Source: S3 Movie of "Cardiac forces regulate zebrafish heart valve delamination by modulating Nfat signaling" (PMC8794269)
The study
The authors image the superior atrioventricular (AV) valve of living zebrafish embryos, in beating and in stopped hearts, to learn how this valve takes shape and what mechanical forces from the heartbeat do in it.

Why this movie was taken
It is part of the basic description of valve shape in untreated beating hearts, here in one embryo at 72 hours postfertilization. Tg(fli1a:gal4ff;UAS:EGFP-CAAX) marks endocardial cell membranes (green); BODIPY TR Ceramide counterstains blood plasma and the cardiac jelly (magenta). Spinning-disk imaging, 100 frames per second. One panel, two parts in sequence: first a single z slice through the cardiac cycle, with a clock in ms; then a z-stack at one fixed moment of the cycle, when the valve is closed, labelled with z position in microns, so changes there are depth, not time. Ventricle on the left, atrium on the right, the AV canal between them. Cyan arrows were added by the authors to point at a place of interest at the valve. Scale bar 20 µm.

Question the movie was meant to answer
What is the form of the superior AV valve at this stage, how does it move over the heartbeat, and how does it relate to the wall of the canal at different depths?

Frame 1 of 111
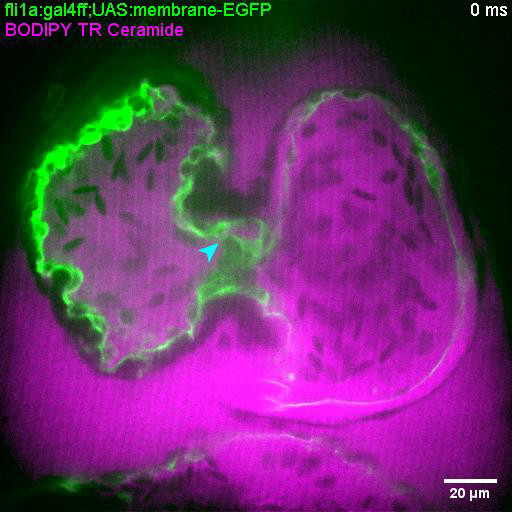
The embryonic heart is a two-chambered pump. Atrial contraction pushes blood through the AV canal into the ventricle, and the valve must then close so that ventricular contraction does not drive blood back. Fli1a-driven membrane EGFP outlines the endocardium, which is a thin, smooth lining in the atrium and a thicker, scalloped one along the outer ventricular wall, where trabeculae are probably forming. Ceramide fills the plasma, leaving red blood cells as dark ellipses. It also stains cardiac jelly, the matrix between endocardium and myocardium.

In other work, endocardial cells over the superior cushion move into the underlying matrix from about 50 hours and form a two-layered sheet, which later splits from the wall and frees a leaflet [PMC13025464]. This movie asks what form the superior valve has taken at 72 hours, how it moves, and how it joins the canal wall.

At 0 ms the canal appears closed: EGFP-positive cells span it from wall to wall, with no clear plasma channel or red cells between the chambers. The atrium is rounded and full, and the ventricle still holds blood, so the ventricle is probably contracting or about to relax. The arrow points from the ventricular side at a notch where the superior tissue meets the wall lining, a likely place for such a split. Deeper in, toward the atrium, membranes enclose a ceramide-positive pocket against the canal muscle; whether it holds jelly or plasma cannot be decided from one plane.

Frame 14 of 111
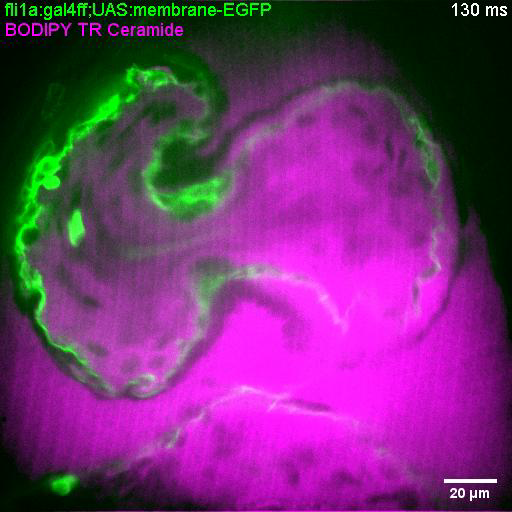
The heart passes from a closed canal into ventricular filling. By 40 ms the superior valve tissue has lifted off the inferior side, and by 50 to 60 ms the ventricular free wall is already moving outward, before the atrial wall visibly moves, so ventricular relaxation probably starts the opening. Red cells enter the gap by 60 ms. Atrial contraction is then clear by 110 ms: the inferior atrial wall moves inward, and the ventricle widens as its scalloped inferior endocardium is stretched smoother. An EGFP-bright circulating cell drifts toward the canal, reaches its mouth at 110 ms and appears as a smear inside the ventricle at 120 ms. If it is one cell, it crossed about 55 µm in 10 ms, roughly 5 mm/s, so the atrial jet is fast. By 130 ms a bright cell lies near the outer ventricular wall while a faint streak, probably another cell, crosses the canal.

The superior tissue is not a thin flap here. It folds up as a compact, multilayered band against the canal wall, probably pressed there by flow and wall movement. Its ceramide-positive pocket travels with it and narrows from about 60 ms, but whether it holds jelly or plasma remains open.

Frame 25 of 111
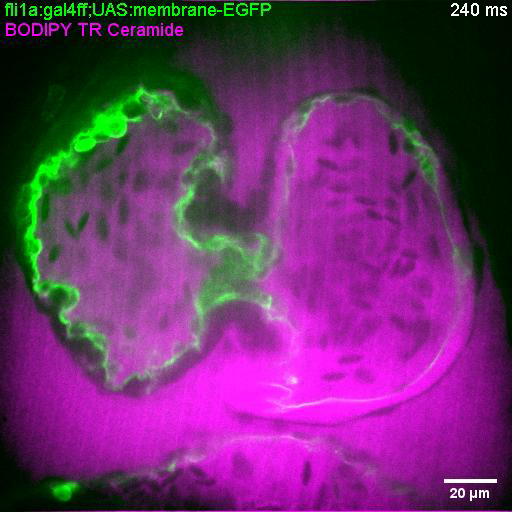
The heart passes from late atrial contraction into ventricular contraction, and the canal shuts between. At 150 ms the superior tissue has swung toward the inferior lining across a narrow gap; by 170 ms the two meet. The atrium looks smallest at about 150 to 160 ms, so the valve meets just as atrial emptying gives way to refilling. The folded band has spread into a broad plug of EGFP-positive cells, which then stays in place through 240 ms with no red cells crossing.

Closure involves more than the valve: the superior canal wall itself bends about 20 µm inward and also shifts toward the atrium, deepening the cleft between chambers. Contraction of canal muscle probably brings the thick cushions together, while rising ventricular pressure may seal them.

The ventricle keeps its size until about 210 ms, some 40 ms after contact, then its free wall moves clearly inward and the lining folds deepen, as expected if pressure builds behind a shut valve before ejection. Its outline there loses roughly a quarter of its area by 240 ms. The atrium meanwhile refills and rounds out; its red cells are blurred at first but distinct by 220 ms, so inflow has probably slowed. A plasma-filled notch indents the plug's atrial side without visibly passing through it.

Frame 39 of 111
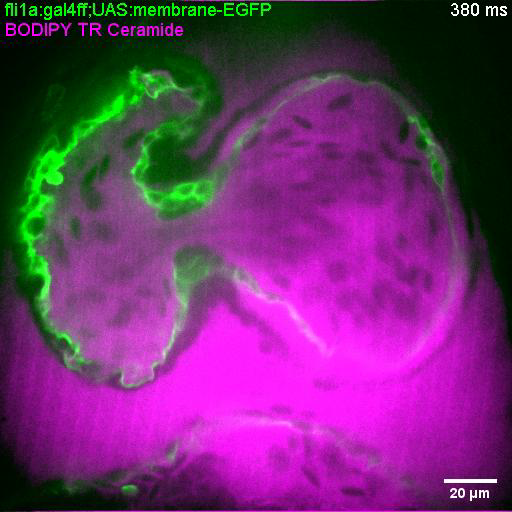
The heart leaves ventricular contraction and begins its next filling. The canal is still sealed at 260 ms, yet the superior tissue is already changing. Its pocket against the canal muscle widens, and at the arrow, at 270 to 280 ms, the ventricular-side notch reaches up between tissue and wall lining. A faint ceramide-positive strand runs from the notch over the tissue's shoulder toward the pocket, which could be the start of a split between layers, though an EGFP-positive membrane still seems to cross it.

By 310 ms the superior tissue has peeled off the inferior side, while the inferior atrial wall has barely moved. That wall moves inward only by about 360 to 380 ms, so this second opening supports ventricular relaxation as the start, with atrial contraction driving later flow. Compared with the first opening near 40 ms, the beat repeats about every 270 ms, roughly 220 per minute.

As it opens, the plug splits in two, showing that endocardial tissue from both sides formed it. The superior part retracts into a compact, at least two-layered band of cells, its pocket shrinking again, while a smaller mound stays inferiorly. The whole canal also shifts toward the ventricle, reversing its closing movement, and the adjoining atrial wall stretches into a funnel. Ventricular folds flatten, and dark streaks in the canal by 360 ms are probably red cells passing fast.

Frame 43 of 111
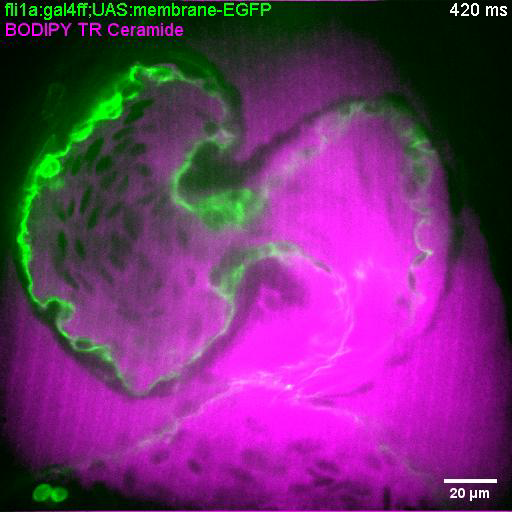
The atrium is at its fastest emptying, and the valve is already starting to close before flow has clearly stopped. The inferior atrial wall, nearly straight at 380 ms, bows into the lumen by 410 ms. The outer atrial endocardium crumples by 410 to 420 ms, lifting away from the dark muscle layer over a ceramide-positive space, probably cardiac jelly that thickens as the muscle shortens. Red cells thin out in the atrium and collect in the widening ventricle, where the endocardium stretches smoother. They are smeared at about 390 to 400 ms but sharp by 420 ms, so inflow has probably slowed.

From 400 ms the whole canal is pulled back toward the atrium. The superior tissue travels with it and changes from a flat band to a deeper, wedge-like mass, narrowing the gap to the inferior mound without touching it. This matches 150 ms, one beat earlier, supporting a repeatable closure that begins with wall and cushion movement.

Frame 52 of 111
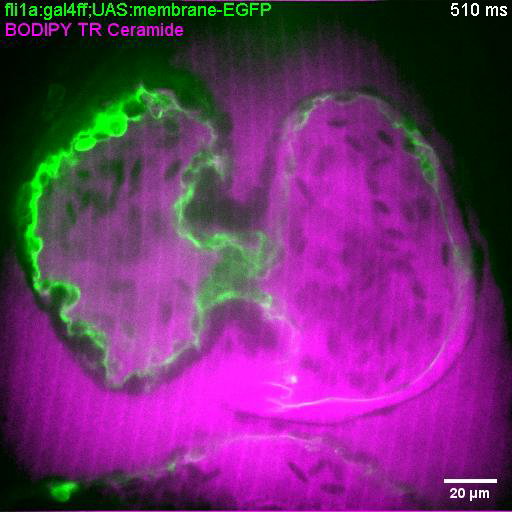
The second closure completes, and the valve holds while the ventricle contracts and the atrium refills. By 440 ms the superior tissue meets the inferior lining, about 270 ms after the same contact one beat earlier, so closure repeats closely. Contact first reaches the atrial-side crest of the inferior wall. From about 480 ms a plasma notch opens there, while the cells nearer the ventricle stay together. The seal has therefore shifted ventricleward, probably as the refilling atrium pulls on the canal walls, although out-of-plane tilting could contribute.

The superior tissue hangs from thick, dark canal muscle as a bulky mass. It shows no clear pocket at first contact; the ceramide-positive pocket returns only as the sealed phase goes on, close to both the atrial subendocardial layer and the ventricular-side notch. Neither connection is clear in this plane, so jelly and plasma remain equally possible.

The crumpled atrial endocardium is pulled smooth, and its red cells sharpen by 480 ms as inflow slows. Ventricular folds deepen and the free wall moves inward from about 480 to 490 ms, with fewer red cells left in this plane, consistent with ejection.

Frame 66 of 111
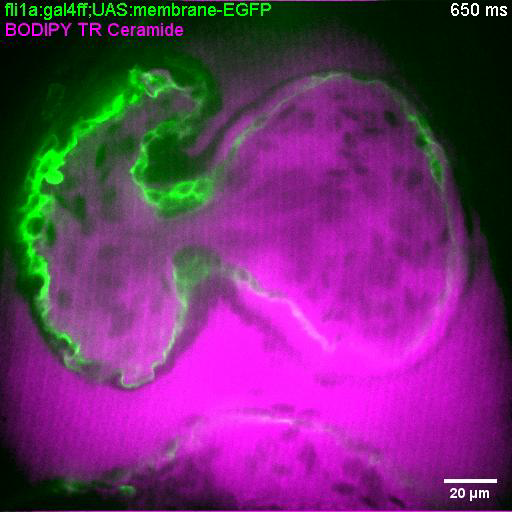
The heart opens its valve a third time and begins atrial emptying, again about 270 ms after the previous opening. The canal is sealed at 530 ms, the superior and inferior tissues are parting by 560 ms, and a clear plasma channel lies between them at 580 ms. Red cells in both chambers stay sharp while the gap widens, and the ventricular free wall is already moving outward by 590 to 600 ms; the inferior atrial wall moves inward clearly only from about 630 ms, and streaked flow fills the canal by 650 ms. Opening thus precedes fast flow, supporting ventricular and canal relaxation as its start. Meanwhile the superior canal moves roughly 15 µm toward the ventricle, drawing the atrial roof into a funnel.

The superior valve now resolves as two tiers of membrane-outlined cells against the canal muscle. At 540 to 550 ms, just before opening, the arrow again marks the notch on its ventricular side, so the layers part here at the same moment of each beat. The ceramide-positive pocket, enclosed by membranes at 560 to 580 ms, is nearly gone by 630 ms, probably squeezed flat as the tissue folds up, though it may tilt out of plane. The inferior mound stays smaller, with no such pocket.

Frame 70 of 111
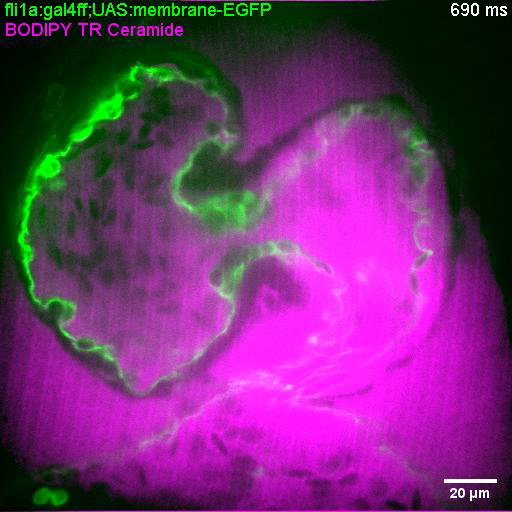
The atrium completes most of a third emptying, and the canal begins closing while it is still open. The inferior atrial wall bows deep into the lumen. Its outer endocardium crumples away from the dark muscle over a widening ceramide-positive layer, as expected if jelly thickens when muscle shortens. Red cells almost vanish from the atrium in this plane and crowd the ventricle, whose lining stretches smoother; they are sharp again by 680 to 690 ms, so inflow has probably slowed. Toward the venous end, atrial membranes gather into fine folds, either through shortening or by moving into the plane.

The canal barely moves until 660 ms, then travels about 13 µm toward the atrium by 690 ms. The superior tissue goes with it, thickening from a two-tiered band into a blunt wedge, so the gap narrows markedly without contact. Its pocket has not clearly reopened. The inferior side resolves as a thinner cuff of outlined cells. This again resembles the previous beat about 270 ms earlier, supporting wall-led closure.

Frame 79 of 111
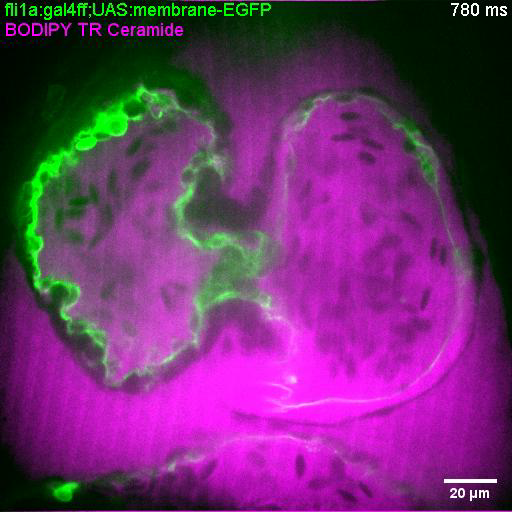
The third closure completes and the valve holds while the ventricle contracts and the atrium refills. The superior tissue all but meets the inferior crest by 700 ms and is broadly joined to it by 720 ms, about 270 ms after the previous contact. The final step from narrow gap to broad contact thus takes only 10 to 30 ms, whereas the seal lasts through 780 ms with no red cells seen crossing.

The superior tissue spreads into a deep plug spanning the canal, anchored along thick superior muscle, so sealing appears to rely on bulky tissue in broad contact rather than thin flaps meeting at their tips. From about 750 ms the plug parts at its atrial edge and a plasma notch widens, while its ventricular part stays joined, repeating the ventricleward shift of the seal. Atrial refilling probably pulls that edge open.

The ventricle stays wide until about 740 ms, then its free wall moves inward, folds deepen and red cells thin out, consistent with ejection beginning once the valve is already shut. The atrial endocardium smooths early, most of its expansion occurring by 740 ms, and its red cells sharpen as inflow probably slows.

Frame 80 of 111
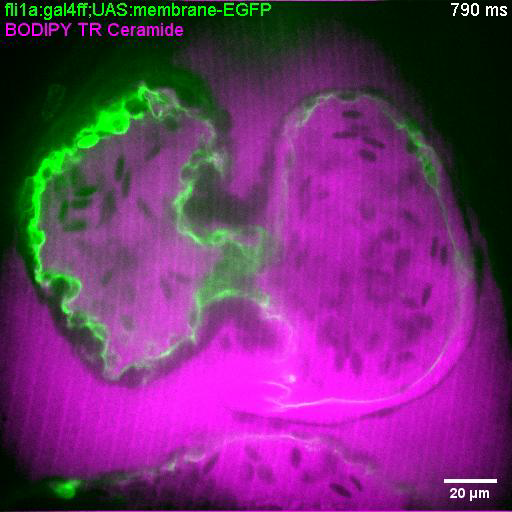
The ventricle is late in its contraction, with the valve still sealed. Its outer wall is still creeping inward and its deep endocardial folds remain, while red cells near the outer wall appear as crisp ellipses in almost the same places as 10 ms earlier. Ventricular blood there is therefore moving slowly, probably because ejection is fading. Atrial red cells hardly shift either, and the atrium is full and ready for the next beat. By the earlier timing, opening would be due around 830 ms, so this phase probably has a few more hundredths of a second to run.

The plug keeps its shape and its contact with both sides of the canal, and no red cells cross it, so the seal holds while flow dies away. Its middle shows diffuse EGFP between brighter superior and inferior linings, without clear cell borders. Its membranes probably lie oblique to this plane, so a single slice cannot show how the cells are layered here.

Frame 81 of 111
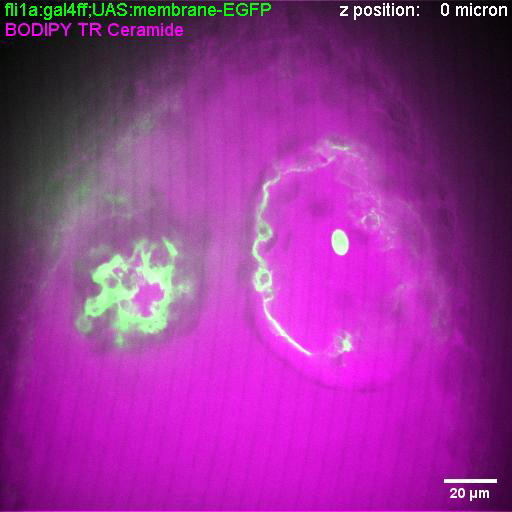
The heart is no longer followed through time here: the movie now holds one moment of the cycle, with the valve closed, and steps through depth, so differences between planes are anatomy. At 0 µm the plane lies outside the AV canal. The two chambers appear as separate bodies, with no valve tissue or canal wall joining them.

The ventricle is cut near one face. Its EGFP-bright endocardium forms a perforated sheet about 40 µm across around a small plasma-filled lumen, ringed by darker tissue, probably muscle. Endocardial prongs reach out into that ring, which fits a lining folded around early trabecular ridges, though grazing the folded wall would exaggerate the mesh.

The atrium is cut deeper, with a broad plasma lumen and a thin lining in which a few rounded cells bulge. Inferiorly, a ceramide-positive layer separates this lining from the dark muscle, consistent with cardiac jelly. The bright ellipse inside is probably an EGFP-positive circulating cell.

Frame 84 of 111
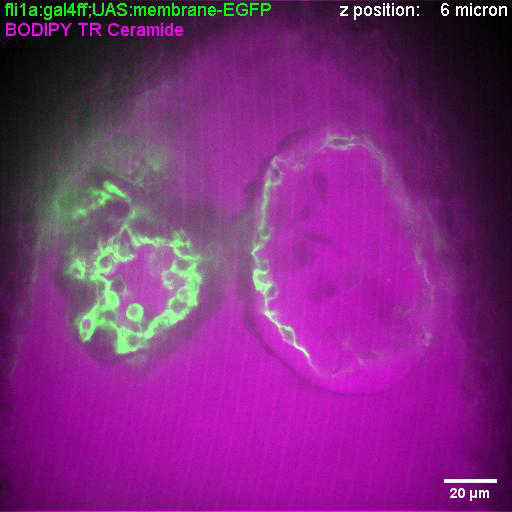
Six microns deeper at the same held moment, the planes are still outside the valve, but the canal is probably close. Dark tissue, probably muscle, begins to bridge the superior cleft between the chambers at 6 µm. The facing atrial lining has a small kink pointing toward the ventricle, yet no endocardium joins the two.

The ventricular "mesh" resolves into a ring of membrane-outlined, rounded cells around a plasma lumen that widens from about 12 to 28 µm. The perforated sheet at 0 µm was therefore largely a grazing cut, while outward pockets into the muscle still fit folds around early trabeculae. A strand from the superior lining reaches a second EGFP-positive structure, possibly outflow-tract endothelium.

The atrial lining stays thin, with rounded cells clustered facing the ventricle and a jelly-like layer inferiorly. Bright circulating cells appear and vanish between planes, so different planes probably come from different beats; blood cells here are not fixed anatomy.

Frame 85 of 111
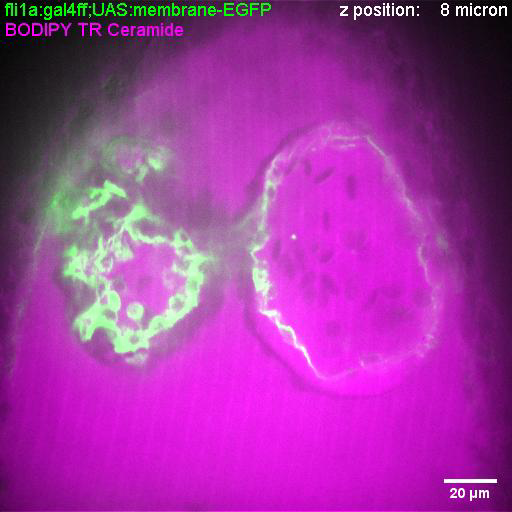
Two microns deeper at the same held moment, the plane probably grazes the outer wall of the AV canal without reaching the valve. The muscle-like bridge between the chambers is more distinct, and a faint EGFP haze within it suggests that canal endocardium lies just below. The ventricular lining now sends a short prong toward the atrium, opposite the kink in the atrial lining, but no sharp membrane joins them and no plasma channel appears.

The strand linking the superior ventricular lining to the second EGFP-positive structure no longer spans the gap. In its place the lining broadens into a bright wedge, so the link was either an oblique fold or a narrow connection confined to shallower planes; an outflow tract remains only a possibility. Farther superiorly, EGFP-positive tissue around a ceramide-positive center could be a vessel.

The inferior atrial lining resolves as a more continuous sheet, still held several microns off the muscle by the jelly-like layer.

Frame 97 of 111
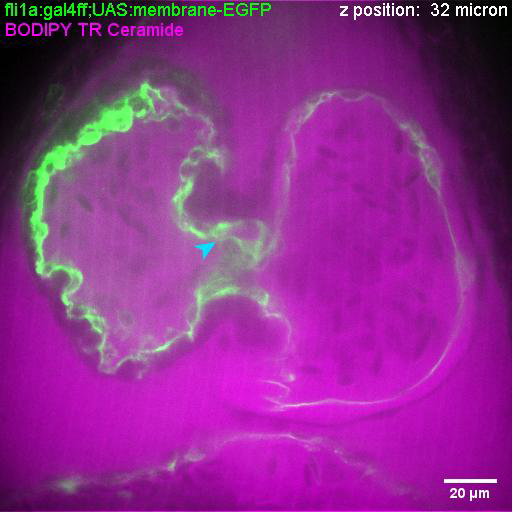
Still at the held, closed moment, the planes from 8 to 32 µm enter the AV canal and show that the valve is not uniform through depth. By 10 to 12 µm thin membranes first join the two chamber linings. At 16 to 22 µm the superior side is still a fairly thin, bright band, while the inferior side is a thicker cuff of outlined cells, one rounded cell bulging into the narrow seam between them.

From 22 to 24 µm the superior tissue thickens and gains a membrane-bound, ceramide-positive pocket against the canal muscle. It is most sharply enclosed at 26 to 30 µm, about 8 µm wide, and persists at 32 µm, where the inferior side is mostly a thin lining over muscle. The 32 µm plane matches the beating slice at 0, 270 and 540 ms, so the stack is held just before opening and that slice passed through the pocket. The arrow marks the notch between the superior tissue and the wall lining on the ventricular side. In an older embryo of this study, at 76 hours, a plasma-filled space open to the ventricle lies in this position, so the pocket could be an early stage of it, but its contents are unproven here.

The second EGFP-positive structure becomes a plasma-filled ring at 12 to 16 µm, then merges into the ventricular lining by 24 µm, fitting an outflow opening or a deep ventricular pocket.

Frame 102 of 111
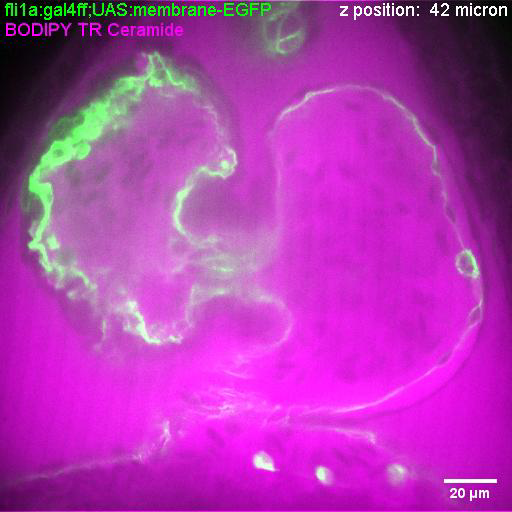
Still at the held, closed moment, the planes from 32 to 42 µm pass through the bulk of the superior valve toward the far side of the canal. The membrane-bound, ceramide-positive pocket remains at 34 µm but loses its outline by 36 to 38 µm. In those planes a low-EGFP gap runs from the ventricle, at the arrow, between the superior wall lining and the valve tissue toward the place the pocket occupied. The pocket may therefore open, or nearly open, onto the ventricular side here. Beyond it, the superior tissue becomes loose, streaky layers across the canal, probably obliquely cut membranes.

By 38 to 42 µm a plasma-like recess lies between these layers and the superior ventricular lining. The arrow follows this junction from 32 to 38 µm. The tissue is probably starting to separate from the wall on its ventricular side, as a leaflet must, while it stays attached on its atrial side; haze leaves the extent of the split uncertain. The inferior side stays a thin cuff over a rounded, dark wall.

Below the atrium, another EGFP-lined, plasma-filled space containing bright cells draws close to the chamber, and could be the venous inflow. Between the tops of the two chambers a new EGFP-positive ring comes into view by 40 to 42 µm.

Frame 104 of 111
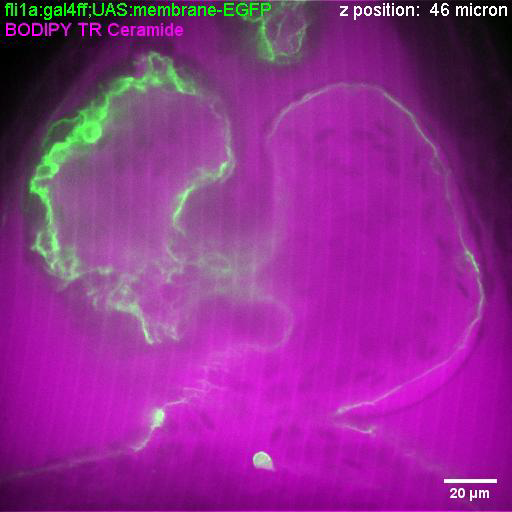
Still at the held, closed moment, the planes from 42 to 46 µm leave the bulk of the superior valve and approach the canal's far side. At 44 µm its streaky layers end in looped membranes that meet the superior ventricular lining, so the recess suspected at 38 to 42 µm is at least partly bridged here. The tissue is probably attached to the wall near this side rather than hanging free. By 46 µm only a faint oval outline remains in the canal, and the inferior cuff fades to haze, though deep blur also weakens these borders. Fine endocardial mesh replaces the inferior ventricular recess, as expected where the plane grazes the folded wall.

The atrial floor, nearly continuous at 42 µm, is open at 46 µm: plasma joins the atrium to the space below, whose linings meet the atrial endocardium at two lips. This strongly supports venous inflow. One bright cell there keeps its place through all three planes, so it may be adherent rather than circulating.

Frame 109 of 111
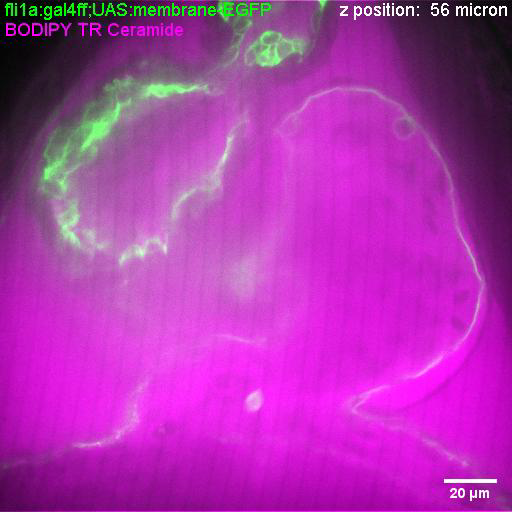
Still at the held, closed moment, the planes from 46 to 56 µm leave the AV canal, so the superior valve ends in depth here. The last oval outline in the canal dissolves by about 50 µm, leaving only an EGFP haze, probably blur from shallower tissue. The inferior cuff flattens to a faint arc, and the ventricular lining draws away from the canal.

The ventricle instead opens at its superior, atrium-facing corner. By 54 to 56 µm its two linings end there without meeting, and faint membranes lead on toward the EGFP-positive structure above, now a cluster of outlined cells. This is probably the outflow tract, which makes the outflow reading of the 12 to 24 µm ring less likely than a ventricular pocket.

The venous opening stays broad, and the inferior atrial lining turns continuously into the lining below at a sharp lip, strengthening the inflow reading. The jelly-like layer persists beside this lip.

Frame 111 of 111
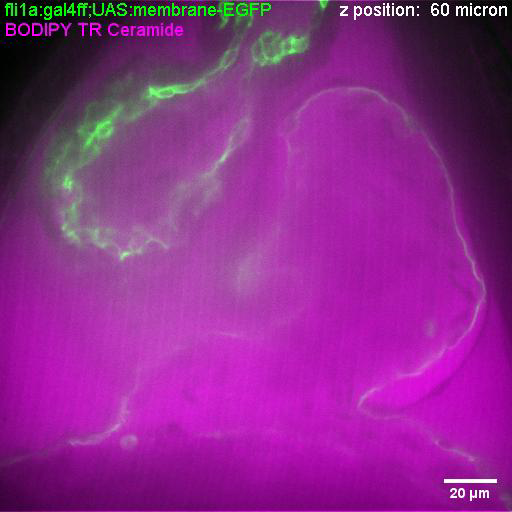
Still at the held, closed moment, the planes from 56 to 60 µm lie beyond the AV canal, and the ventricle now shows a probable exit. Its superior lining continues as a membrane-outlined strand toward the EGFP-positive tissue above, while its atrium-facing lining sends a fainter membrane toward the cell cluster beside it. The two flank a narrow plasma-like passage, which strengthens the outflow-tract reading; the cluster could be part of its lining.

The atrial lining facing the ventricle becomes traceable downward, separating the chambers, and only blurred EGFP remains where the canal was. Plasma still joins the atrium to the probable venous inflow, and the jelly-like layer persists beside the lip. A bright cell appears in the ventricle only at 58 µm, as expected for circulating cells.

Across depth, canal tissue spans roughly 10 to 50 µm. The superior valve is a thin band near one side, bulkiest around its enclosed pocket at about 24 to 34 µm, notched from the ventricular side at about 32 to 42 µm, and probably wall-attached near the other side. It looks more like a thick, folding cushion that is perhaps beginning to split from the wall than a thin, free leaflet, though its pocket's contents remain unproven.

